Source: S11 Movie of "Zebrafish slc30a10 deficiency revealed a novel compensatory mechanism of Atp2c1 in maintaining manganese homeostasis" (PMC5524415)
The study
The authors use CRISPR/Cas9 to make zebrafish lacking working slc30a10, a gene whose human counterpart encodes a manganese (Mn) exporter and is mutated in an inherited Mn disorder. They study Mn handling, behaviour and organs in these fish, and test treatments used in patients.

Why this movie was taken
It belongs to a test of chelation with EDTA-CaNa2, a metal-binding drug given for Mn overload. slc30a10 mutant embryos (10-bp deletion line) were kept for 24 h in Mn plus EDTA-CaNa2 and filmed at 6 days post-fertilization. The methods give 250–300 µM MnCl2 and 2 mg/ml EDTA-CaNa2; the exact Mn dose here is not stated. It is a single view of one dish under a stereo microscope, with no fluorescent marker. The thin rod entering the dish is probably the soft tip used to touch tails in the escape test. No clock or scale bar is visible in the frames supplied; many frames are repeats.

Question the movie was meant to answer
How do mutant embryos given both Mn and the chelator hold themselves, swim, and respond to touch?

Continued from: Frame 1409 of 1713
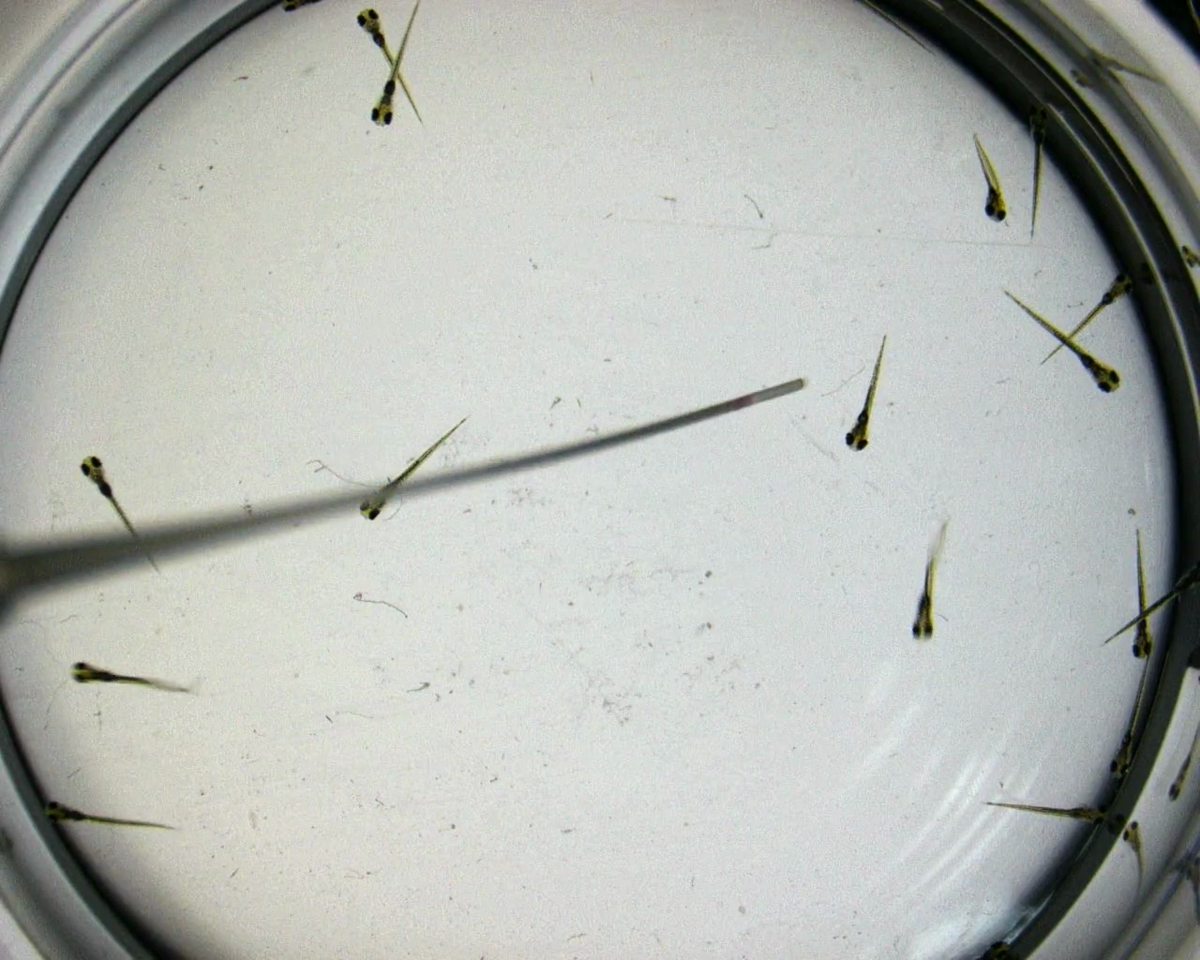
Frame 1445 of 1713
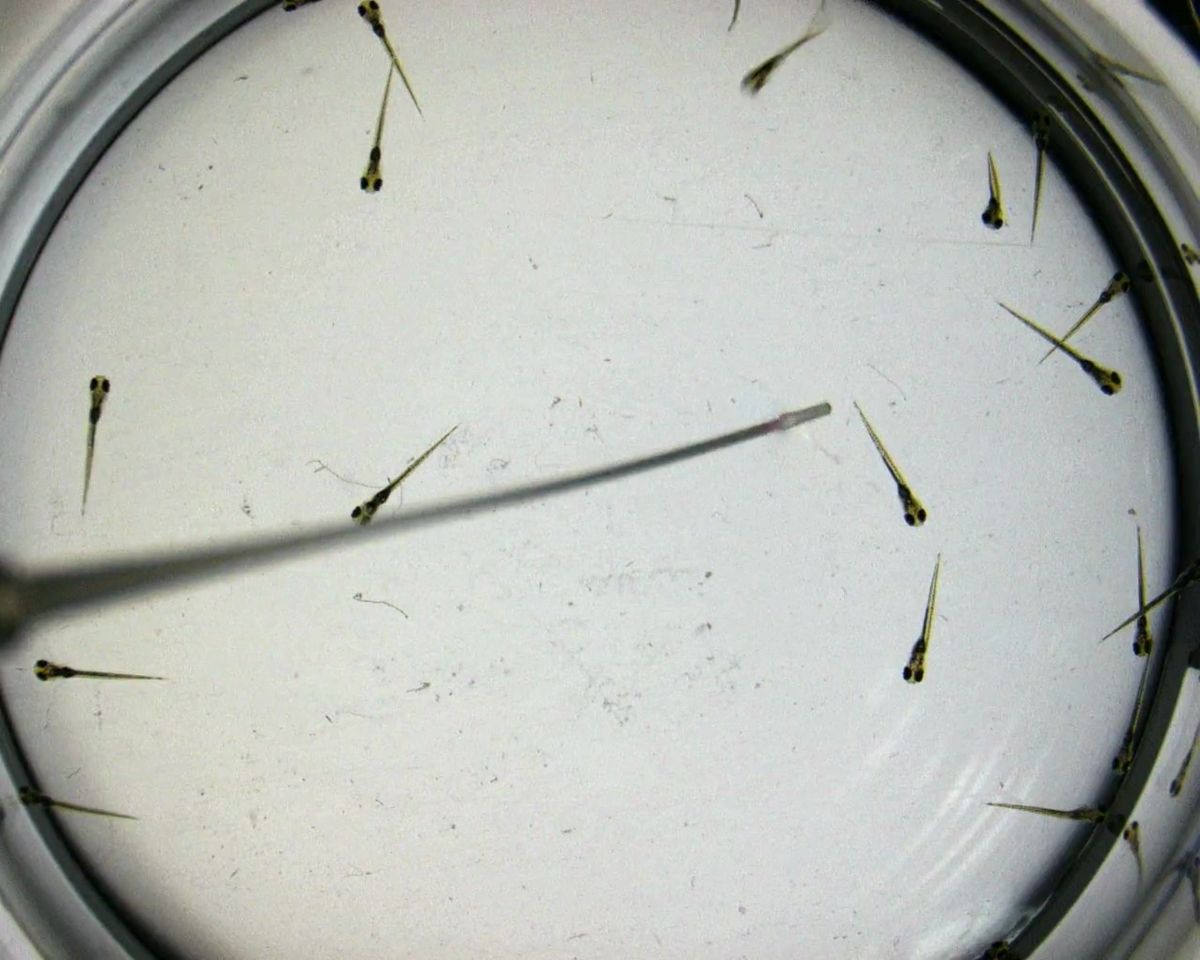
The larva nearest the tip gives a possible fourth touch response, a mild one. The tip advances to where its trunk had been, and by the next view the larva has turned about 40 degrees away from the approaching side. It glides to rest within a body length, straight and back-up. Touch-driven contraction of trunk muscle on the opposite side fits, but contact is not resolved and water movement sensed by hair cells could also explain it.

The tip then reaches its tail end, yet the larva stays still. Contact too light to excite touch neurons, a difference in depth or a response briefly reduced after the first bout are all possible, so this is not a clear failure.

At about the time of the first turn, the isolated larva turns about 35 degrees and swims clear of the shaft, while the two tail-beating larvae straighten as their bouts end. Later, one of the crossed pair swims forward and another larva darts in from outside the view with a blurred tail, both far from the tip and probably spontaneous. The larva under the shaft hardly moves.

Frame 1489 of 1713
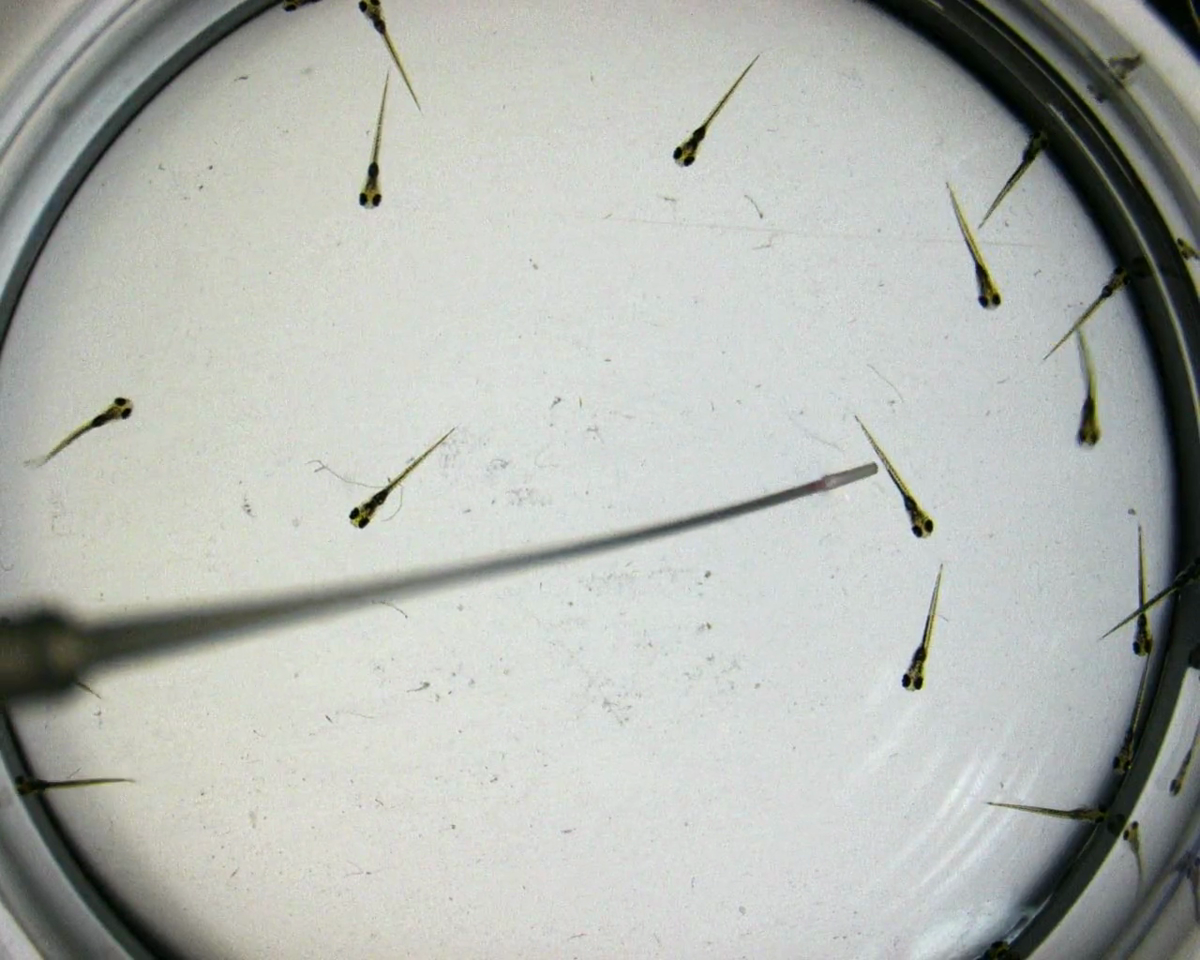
The larvae near the wall, away from the rod, swim in a short relay. One by the wall bends its tail first; its neighbour then curls strongly and swims forward, ending just beside another larva's tail; only then does that larva turn about 45 degrees and leave. Water movement from each swimmer, sensed by lateral-line hair cells, or light contact could have triggered the next bout. A crossed neighbour stays still, so coincidence remains possible.

The larva nearest the tip does not bend even as the tip slides beside its tail half. At most a sliver separates them, so firm contact is unproven, and reduced responsiveness after its last bout remains possible.

As the last relay swimmer moves, two larvae by the opposite wall also begin bouts. One lies beneath the rod's out-of-focus base, where contact is unlikely. Another beyond the shaft turns about 50 degrees earlier, rests, then beats its tail tip again. The larva that darted into view glides to rest, and swimmers whose heads stay visible remain back-up.

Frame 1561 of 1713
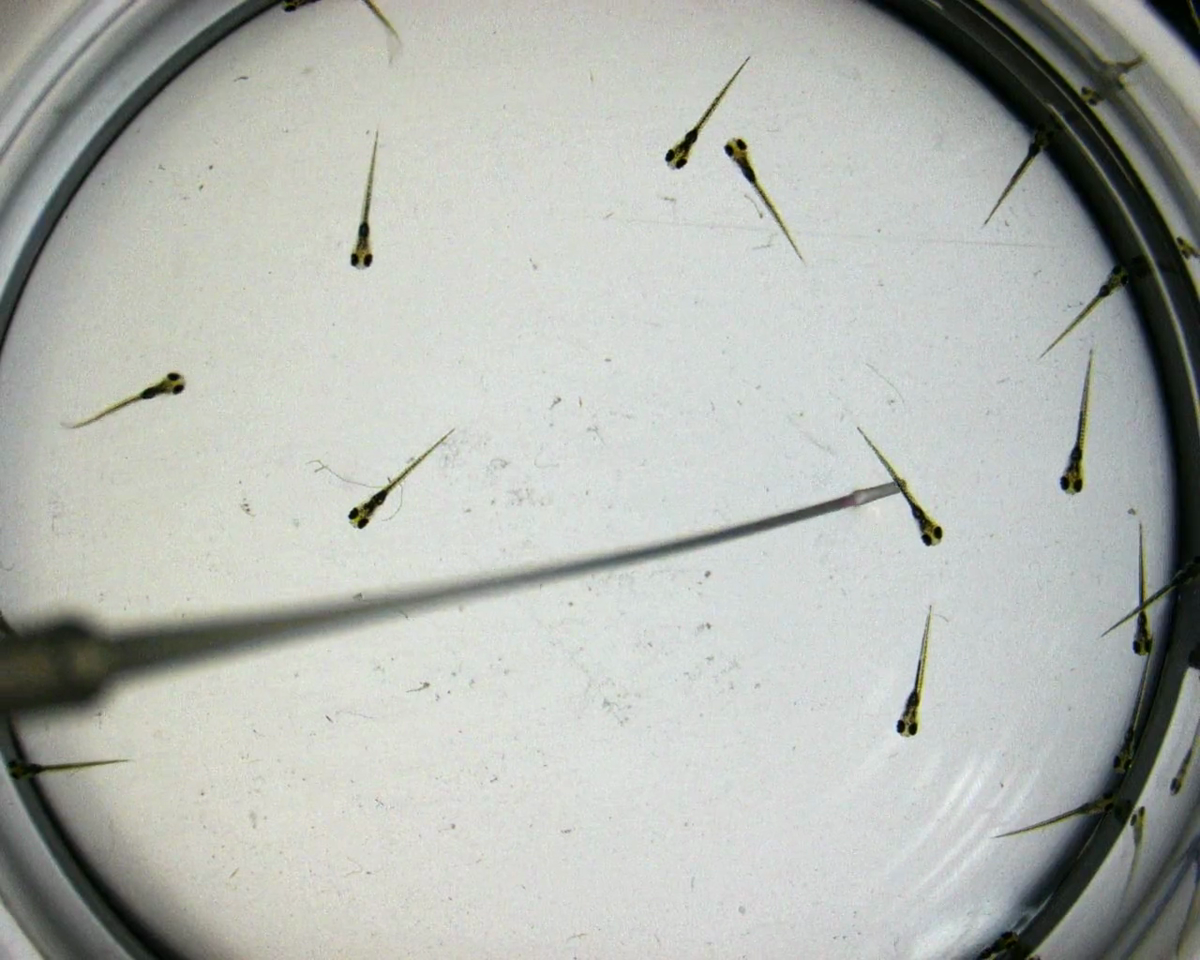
The larva nearest the tip shows no escape, even though the tip crosses its trunk in projection, withdraws and returns to the trunk edge. It stays straight, shifting only slightly sideways and forward, perhaps nudged or moved by water. A tip at another depth, contact too weak to drive the escape circuit, or habituation after its earlier bout could explain this. It remains the best candidate for a missed response, but one unproven contact does not establish a deficit.

While the tip still lies across that trunk, a larva more than a body length away almost certainly reverses by about 150 degrees, then turns a little further and rests beside a neighbour that barely reacts. Just afterwards, and before the tip withdraws, one distant larva swims forward and wall larvae curl their tails. Shared vibration is plausible, but several others stay still.

The isolated larva alternates tail-tip beats with straight rests, gaining about half a body length, as expected of intact bout control. Open-water larvae remain back-up.

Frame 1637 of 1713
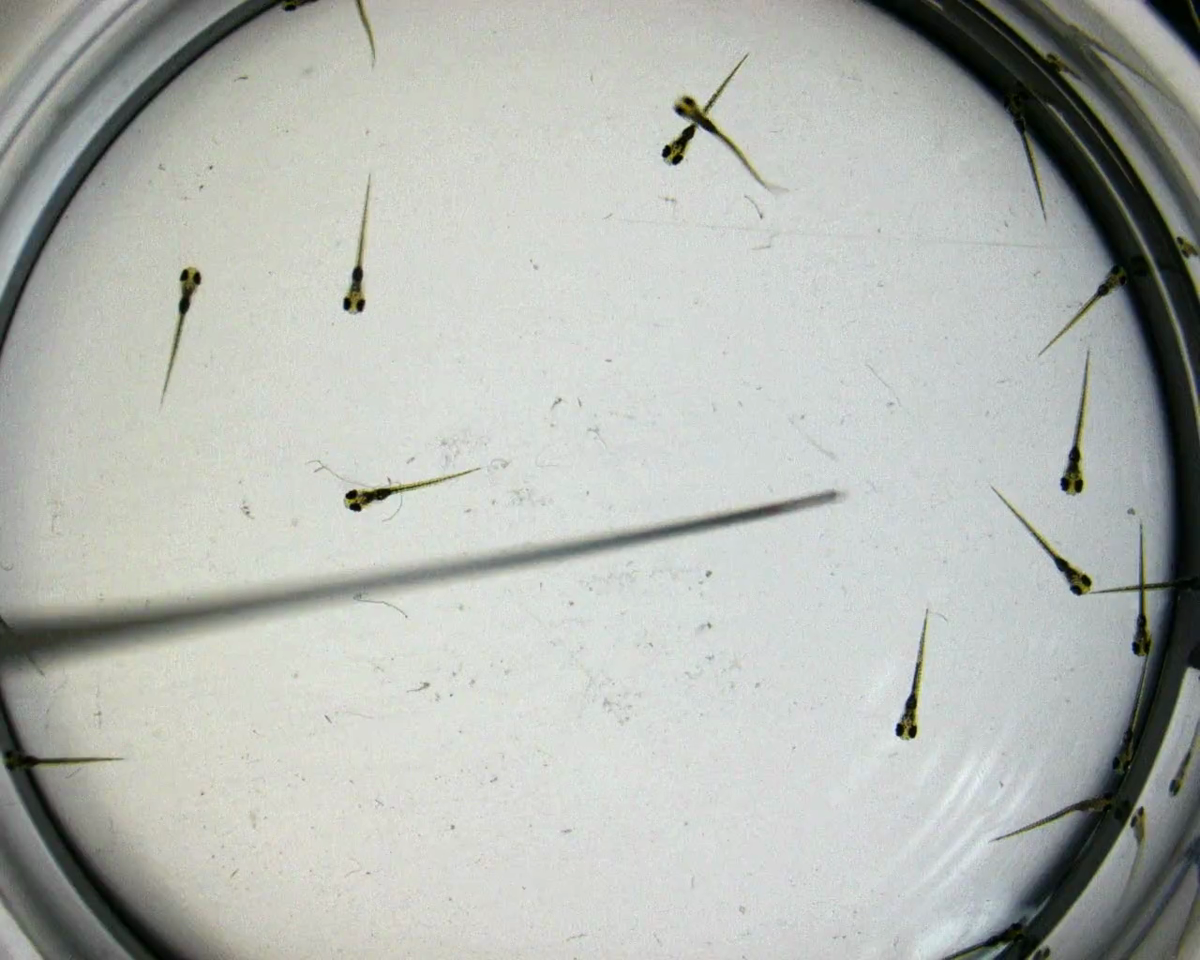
The larva nearest the tip now escapes, so the candidate missed response is no longer convincing. This time contact is supported: where the tip crosses its tail half, the trunk bows away from the rod by most of its own width while the tail end stays in place. By the next view its whole body is blurred, and it has left and swung about 25 degrees away from the rod. It then partly turns back and glides to rest just over a body length from its start, straight and back-up. Touch neurons probably pushed hindbrain escape cells past threshold once the tip pressed firmly enough; whether the bow is passive pressing or already the start of the bend cannot be told. Weak or absent earlier contact explains its stillness better than lost sensation, but brief habituation is not excluded.

As the tip lies over that tail, a distant larva beside the shaft bends its tail and pivots about 30 degrees, then rests. Later, around the rod's withdrawal, the isolated larva turns about 60 degrees and swims nearly a body length, another advances straight, and one of the top pair swims over or under its unmoving neighbour. Water movement or coincidence could explain this. Swimmers in open water remain back-up.

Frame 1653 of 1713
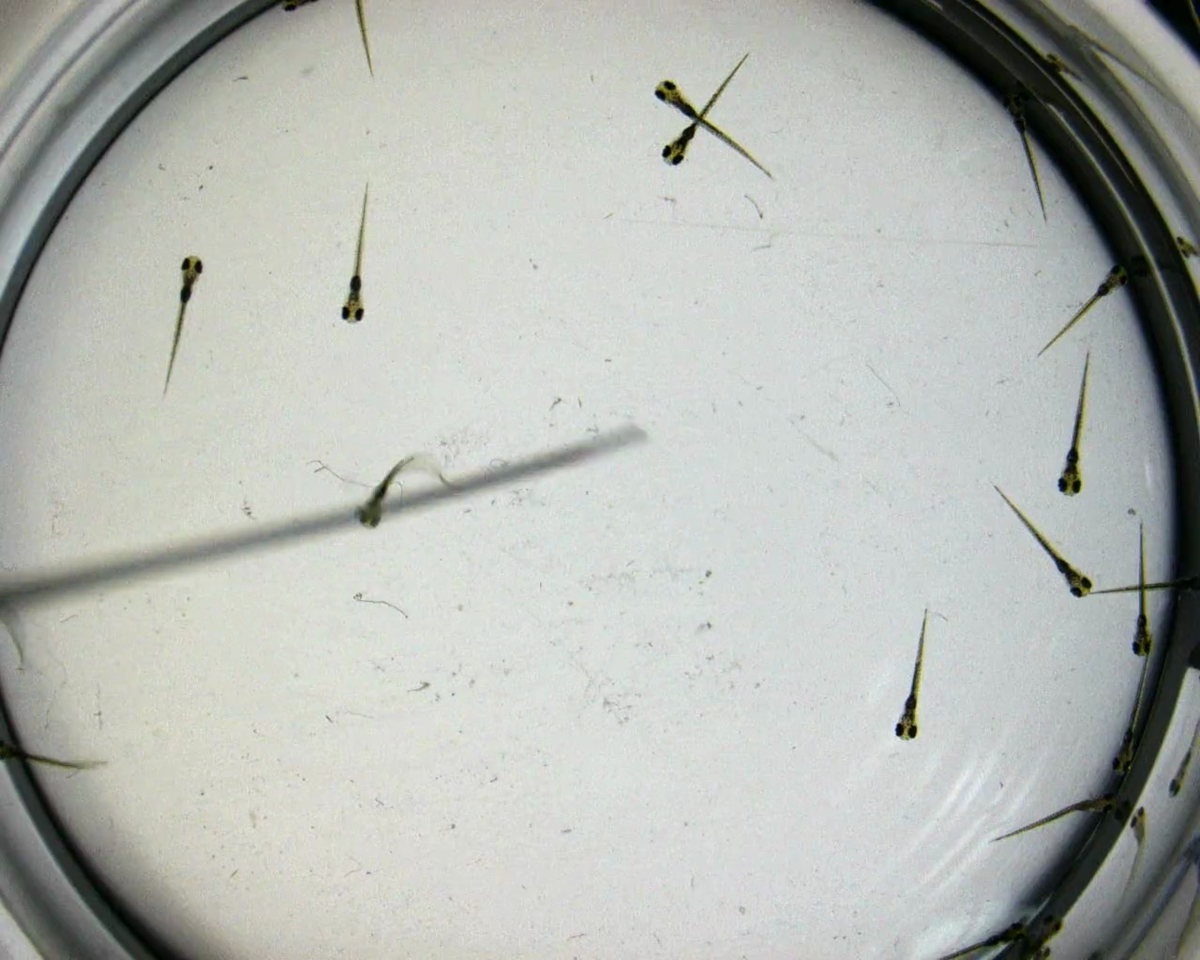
The larva that had pivoted beside the shaft now starts a stronger turn: it stays straight while the rod sweeps closer, then swings its head roughly 45 degrees as its blurred tail curls to the same side. Such a bend points to strong one-sided drive to trunk muscle. The turn carries its head beneath the shaft rather than away, which again argues against directed visual avoidance. The rod is out of focus and probably being lifted, so touch is unproven; water movement, shadow or a spontaneous bout could explain it.

One of the crossed pair straightens and coasts slightly forward over or under its still neighbour, with both eyes visible, so its bout ends cleanly. By the wall on the rod's base side, one larva beats its tail and moves outward, and another's tail curves later; this staggering fits separate bouts. The larvae ahead of the withdrawing tip stay almost still, so the recent touch left no visible lasting agitation there.

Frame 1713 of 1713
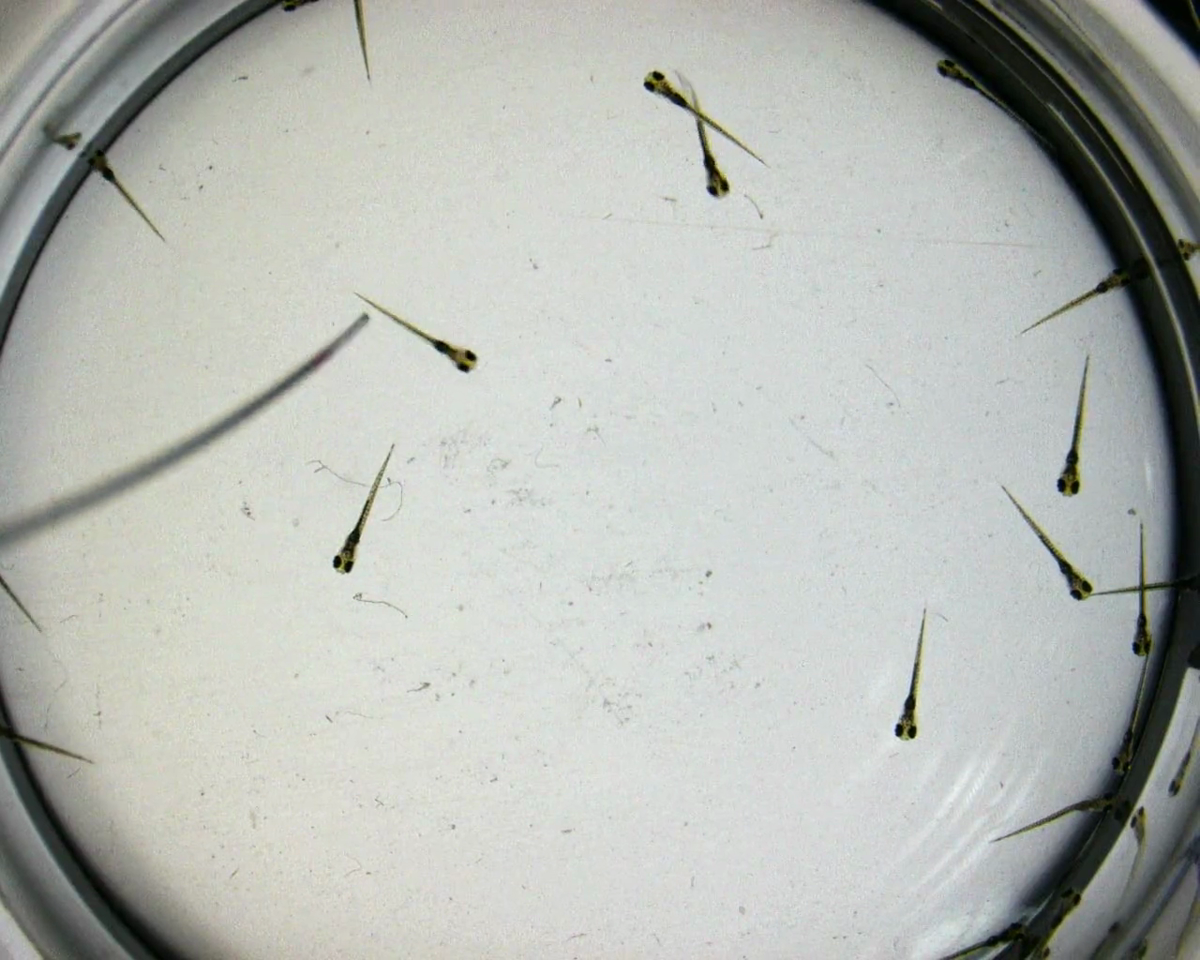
The larvae finish as they began, swimming in separate bouts and settling back-up. The larva that turned beneath the shaft straightens and glides clear, both eyes visible; it stays still as the shaft crosses its tail in projection, so the rod probably lies above it. The isolated larva then beats its tail, turns about 40 degrees and swims to the wall. Next, a larva that had been resting ahead of the moving rod fans its head, curls its tail and turns about 60 degrees while the tip is still over half a body length away. It turns toward the tip's side, so touch and directed avoidance are unlikely. The tip then nears its tail, but a small gap leaves touch untested. One of the crossed pair turns about 50 degrees and swims on.

Overall, these mutants show working balance, with two swimmers righting themselves after a clear tilt, together with bout control and several probable touch escapes. This agrees with chelator protection, but the movie alone cannot show that without untreated or Mn-only mutants, or whether EDTA acted inside the fish or in the water.

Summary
These 6-day-old slc30a10 mutants, kept in Mn plus EDTA-CaNa2, show working balance and locomotion. In other work, SLC30A10 exports Mn from cells, and CaEDTA stays outside cells, raises urinary Mn and reaches the brain poorly (PMC9687779), so here it could promote excretion or bind Mn in the water. From frame 1, open-water larvae mostly rest straight and back-up. Through frames 1–577, before the rod, they swim and turn in separate bouts, and most have left their starting places by the end of it, so brainstem and spinal circuits can start, steer and stop trunk muscle.

Balance is also challenged. One swimmer lands tilted by frame 109 and slowly rights itself by about 217; another lies on its side near frames 946–958, beside an escaping neighbour, and is back-up by 976. Both recover.

A turn away from the newly lowered rod by frame 607 is the first possible response. Escapes follow by 916, 1084, 1258 and 1579, with a milder one by 1411. Contact is best supported at 1078, where the larva is pushed sideways, and 1573, where its trunk bows at the tip. The C-bend is caught at 1258, but with a gap still visible. Spontaneous bouts continue to frame 1713, with no visible decline.

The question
The larvae hold themselves back-up, swim in ordinary bouts and usually escape when contact is likely. Posture is clear in open water (1, 977, 1149, 1445, 1713), apart from the two tilts that recover; larvae at the wall are hard to judge, and pitch is poorly seen from above. Touch responses are probable rather than proven, because views are sparse and few larvae were tested. Stillness with the tip overlapping a larva (865, 1561) is not failure: both larvae escaped later.

The paper's companion movies support chelator protection. In mutants given 250 µM Mn alone, most larvae lie on their sides, several with bent trunks, none leaves its place before the rod arrives, and the tip mostly pushes them or evokes short moves. Untreated mutants and Mn-exposed wild types rest back-up and escape, like the larvae here. Dose, batch and timing may differ, and spontaneous activity alone is a weak measure, since those healthy groups also rest for long periods. Whether EDTA acted inside the fish or in the water remains open.

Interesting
1. Two larvae tilt or roll and then right themselves (109–217, 946–976). In other larvae a vestibular body bend near the swim bladder corrects a roll (PMC10006170). Functional but perhaps slow righting is the likely reading; a residual Mn effect is possible, with low confidence. A tilting-chamber test timing recovery across genotypes and treatments would separate these.

2. Larvae often ignore the approaching rod or swim beneath it (1041, 1349, 1409). In the companion movies an untreated mutant and an Mn-exposed wild type also stay still while the tip overlaps the trunk, then escape. Normal tolerance of a slow object is therefore more likely than weak vision or touch. Calibrated force with a side view, plus looming stimuli, would test it.

3. Neighbours sometimes start bouts together or in sequence (1149, 1489), perhaps through wakes sensed by lateral-line hair cells, or direct contact, as when a snout meets a tail by 1114. Before the rod enters, however, 21 bout starts in seven tracked larvae were no more clustered than time-shuffled ones, so any coupling may need the rod or close contact. Confidence is low. Longer rod-free tracking, then ablating hair cells with neomycin, would test it.

